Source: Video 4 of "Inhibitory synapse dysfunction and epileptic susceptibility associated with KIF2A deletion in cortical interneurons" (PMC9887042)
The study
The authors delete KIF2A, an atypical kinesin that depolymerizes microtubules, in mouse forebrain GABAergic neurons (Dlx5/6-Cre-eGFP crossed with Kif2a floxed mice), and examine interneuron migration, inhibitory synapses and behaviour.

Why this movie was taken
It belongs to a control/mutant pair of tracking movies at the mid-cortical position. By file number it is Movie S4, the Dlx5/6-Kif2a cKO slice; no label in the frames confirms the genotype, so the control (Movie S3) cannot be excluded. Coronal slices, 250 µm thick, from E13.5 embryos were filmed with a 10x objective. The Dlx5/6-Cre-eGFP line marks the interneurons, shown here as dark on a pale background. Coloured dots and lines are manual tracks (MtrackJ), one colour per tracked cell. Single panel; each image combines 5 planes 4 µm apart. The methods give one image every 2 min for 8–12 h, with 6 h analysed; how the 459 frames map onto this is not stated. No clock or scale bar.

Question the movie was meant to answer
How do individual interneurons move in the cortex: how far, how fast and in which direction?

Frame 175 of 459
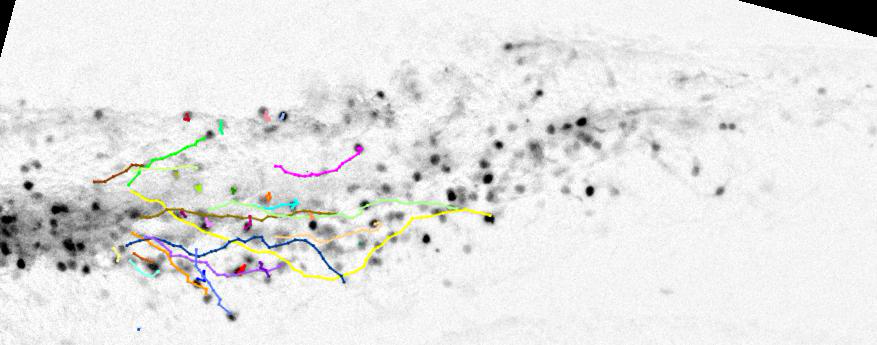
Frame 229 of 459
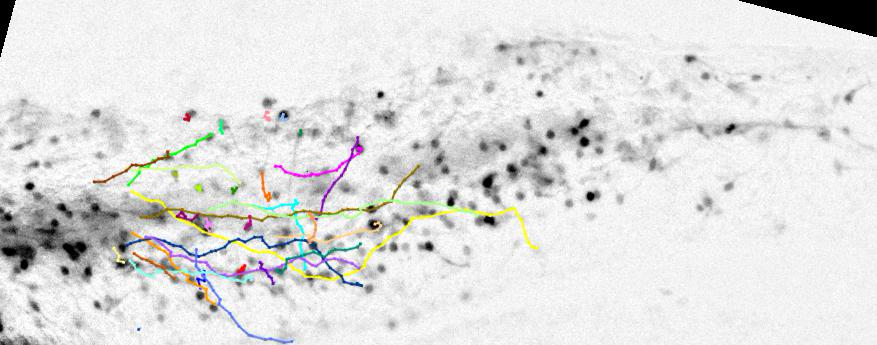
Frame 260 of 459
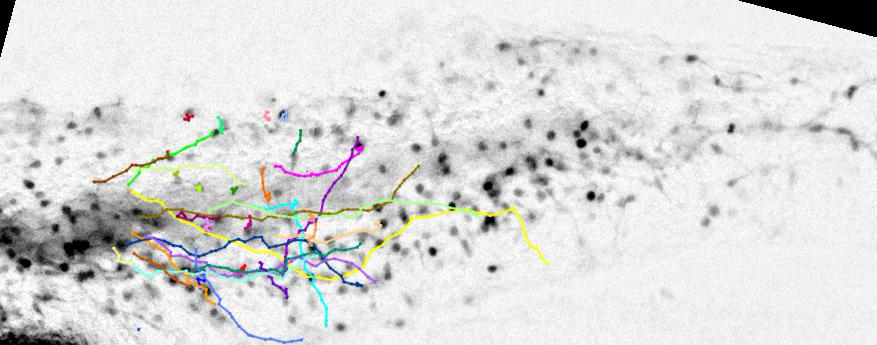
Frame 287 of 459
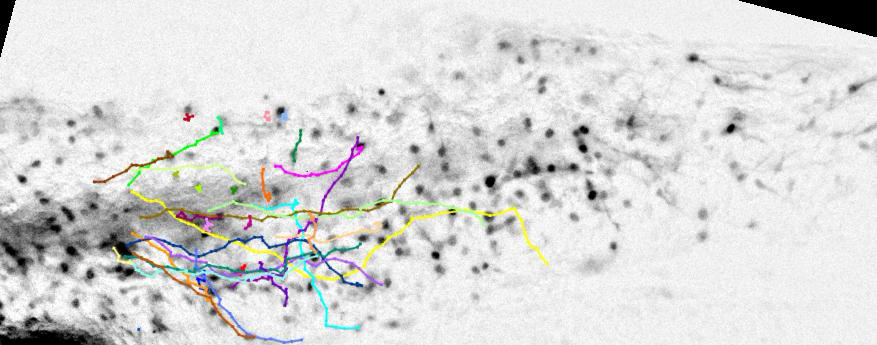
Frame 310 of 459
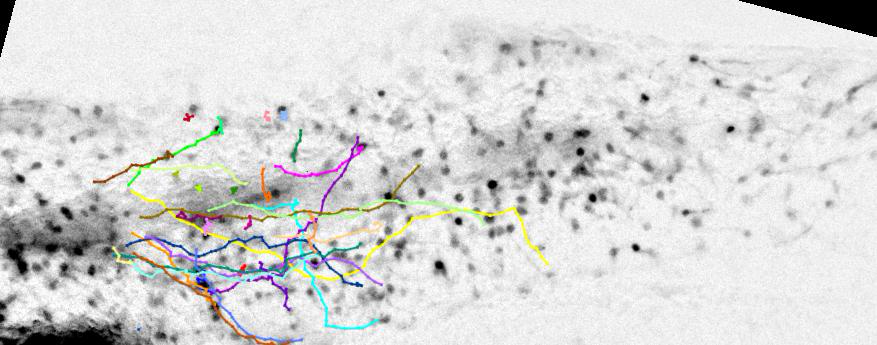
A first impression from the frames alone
Three cells that leave the stream at different times all turn parallel to it at a similar depth, in a lane later filled by the deep mass. The contact sheets show three separate tracked cells heading deep and then bending to run parallel to the stream, at about frames 184-262, 249-310 and 287-354. They turn at similar depths, although their exits are far apart in time. The dark mass along the deep edge later reaches this level. This suggests a deep tangential lane (possibly the subventricular/ventricular border) that single cells enter before a dense cohort arrives. A deep tangential route is known at this age. The new element is the repeated exit-then-realign behaviour and its possible pioneer relation to the later wave. Caveat: two of the turns lie very near the limit of the imaged area, so deeper excursions would be missed. The third lies inside it.

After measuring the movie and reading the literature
Deep-diving interneurons turn near the ventricle's wall
Three tracked young inhibitory neurons dive out of their stream and then run sideways, most likely because they have reached the edge of the brain wall at the fluid-filled ventricle, a behaviour already published for such cells.

The tracks are there, but the lane is probably the edge of the brain wall; this is inferred, since no laminar stain exists and for two of three tracks surface and image limit cannot be separated.

All 3 named tracks leave the thick stream at different times, head deep and then run parallel to it. Only cyan is a sharp cell turning well inside the image (17-19 px). Blue blurs from frame 196 while its integrated signal is roughly kept to frame 220, so it is probably leaving focus. Brown is dim and touches the last row. Tissue drift does not explain the turns: the pial side moves under 2 px.

A faint oblique line lies under the blue and cyan heads by eye. A ridge search places cyan within about 5 px of it and blue about 4 px after extrapolation; it failed at cyan's own frames, where other cells cover the line, and brown was not measurable. Labelled cells later stop along the same slope. At least three other deep-going tracks bottom out elsewhere, so the common depth was partly chosen.

The control gives partial support. Of 10 hand-picked deep tracks, 5 turn, reverse or end within 13 px of the late deep edge, and 5 lie 25-63 px inside it. Against the edge at the time of each event, 6 of 10 lie within 14 px. Only one, brown, clearly turns and then runs along the edge. So the behaviour occurs in control, but not every deep turn is at the edge, and frequencies cannot be compared.

The pioneer idea is weak. The dark mass enters from below at the far left around frames 200-225 and stops near y 322-326. On the right another wall moves up 42 px while the pial side stays still. The opposite wall closing the ventricle is the likelier reading; the eminence facing the cortex is strongly GFP-positive. Against this, the mass is dark right to its edge, unlike the eminence's rim in figure 1A.

The source paper reports distance, speed and loss of direction, with trajectories re-centred, and does not describe these turns. PMC1950908, opened, does: ventricle-directed interneurons scan the ventricular surface and 'move tangentially at the bottom of the VZ'. What remains new is only that three cells of a presumed Kif2a mutant slice still do so. Why they turn is untested. The result is ordinary and scored low.

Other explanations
1. A deep lane inside the wall (subventricular/ventricular border), as the reader proposed: about 12%. For: a known tangential route exists there, and in the control magenta turns 31 px to 63 px inside the edge. Against: 2 of 3 turns measured lie near the outer line, and other cells in this slice bottom out at other depths.

2. Image limit only, deeper excursions unseen: about 13% as the full explanation, and it cannot be separated from the surface for blue and brown (2 of 3), within 1-8 px of the last row. Against for cyan (1 of 3): turns 17-19 px inside.

3. Whole-tissue drift: under 3%. Pial side moves less than 2 px; neighbouring cells do not follow cyan.

4. Pioneers for the dense deep mass (separate question): about 7%. The mass enters from below at x 0-30 near frames 200-225, later at x 50-80 and 100-130, and stops near y 322-326, close to the frame-1 line at left (y 306-310 by edge fit). On the right a second wall moves up 42 px by frame 415 while the pial side moves under 2 px. Better reading, about 55%: the opposite wall closing the ventricle; figures 1A and S2 show the strongly GFP-positive ganglionic eminence facing the cortex. Against it: the mass is dark right up to its edge although the eminence's ventricular rim looks GFP-poor in figure 1A, and the wall that was measured (right) is not the dark mass (left). Cells moving along the cortical surface remain possible.

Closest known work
Nearest, PMC1950908 (opened; Dlx5/6-cre-IRES-EGFP slices, E16, live imaging): ventricle-directed interneurons scan the ventricular surface, then 'move tangentially at the bottom of the VZ' before migrating up; 20.6% of intermediate-zone and 24.3% of ventricular-zone cells head to the ventricle. Same: reporter design, descent, sideways run at the bottom. Differs: E16, not a Kif2a mutant, no late mass. It cites Nadarajah et al. 2002, 'Ventricle-directed migration in the developing cerebral cortex' (not opened). Left as new: only that three cells of a presumed Kif2a cKO slice at E13.5 still do this.

PMC5343589 (opened at passages): separate tangential VZ/SVZ and IZ routes, with EphB2 in their separation. Same: a deep tangential route. Differs: electroporation; no such turn in the passages read.

PMC9774038 and PMC9642031 (listed in a check, not opened): other interneuron migration mutants.

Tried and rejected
- Colour-based track timing: blue and brown masks catch other tracks; positions taken from the overlay, only consistent times used.
- Registration failed on a software argument and was rerun. The window on fixed debris wandered by up to about 5 px, so shifts below that mean little.
- Automatic deep-edge detection in the main movie scattered on early frames; the ridge search worked in part and locked onto cells or onto the opposite wall in several columns (x 330 and 370 at frames 240-260; x 410-490 in early frames).
- Control distances depend on the edge used: the second purple track is 59 px from the late edge but 11 px from the edge at its own time. Points were hand-picked, so the counts are not frequencies.
- µm and hours not computed: no scale bar, frame timing unclear.
- Pioneer-then-cohort tested by kymographs and dropped.

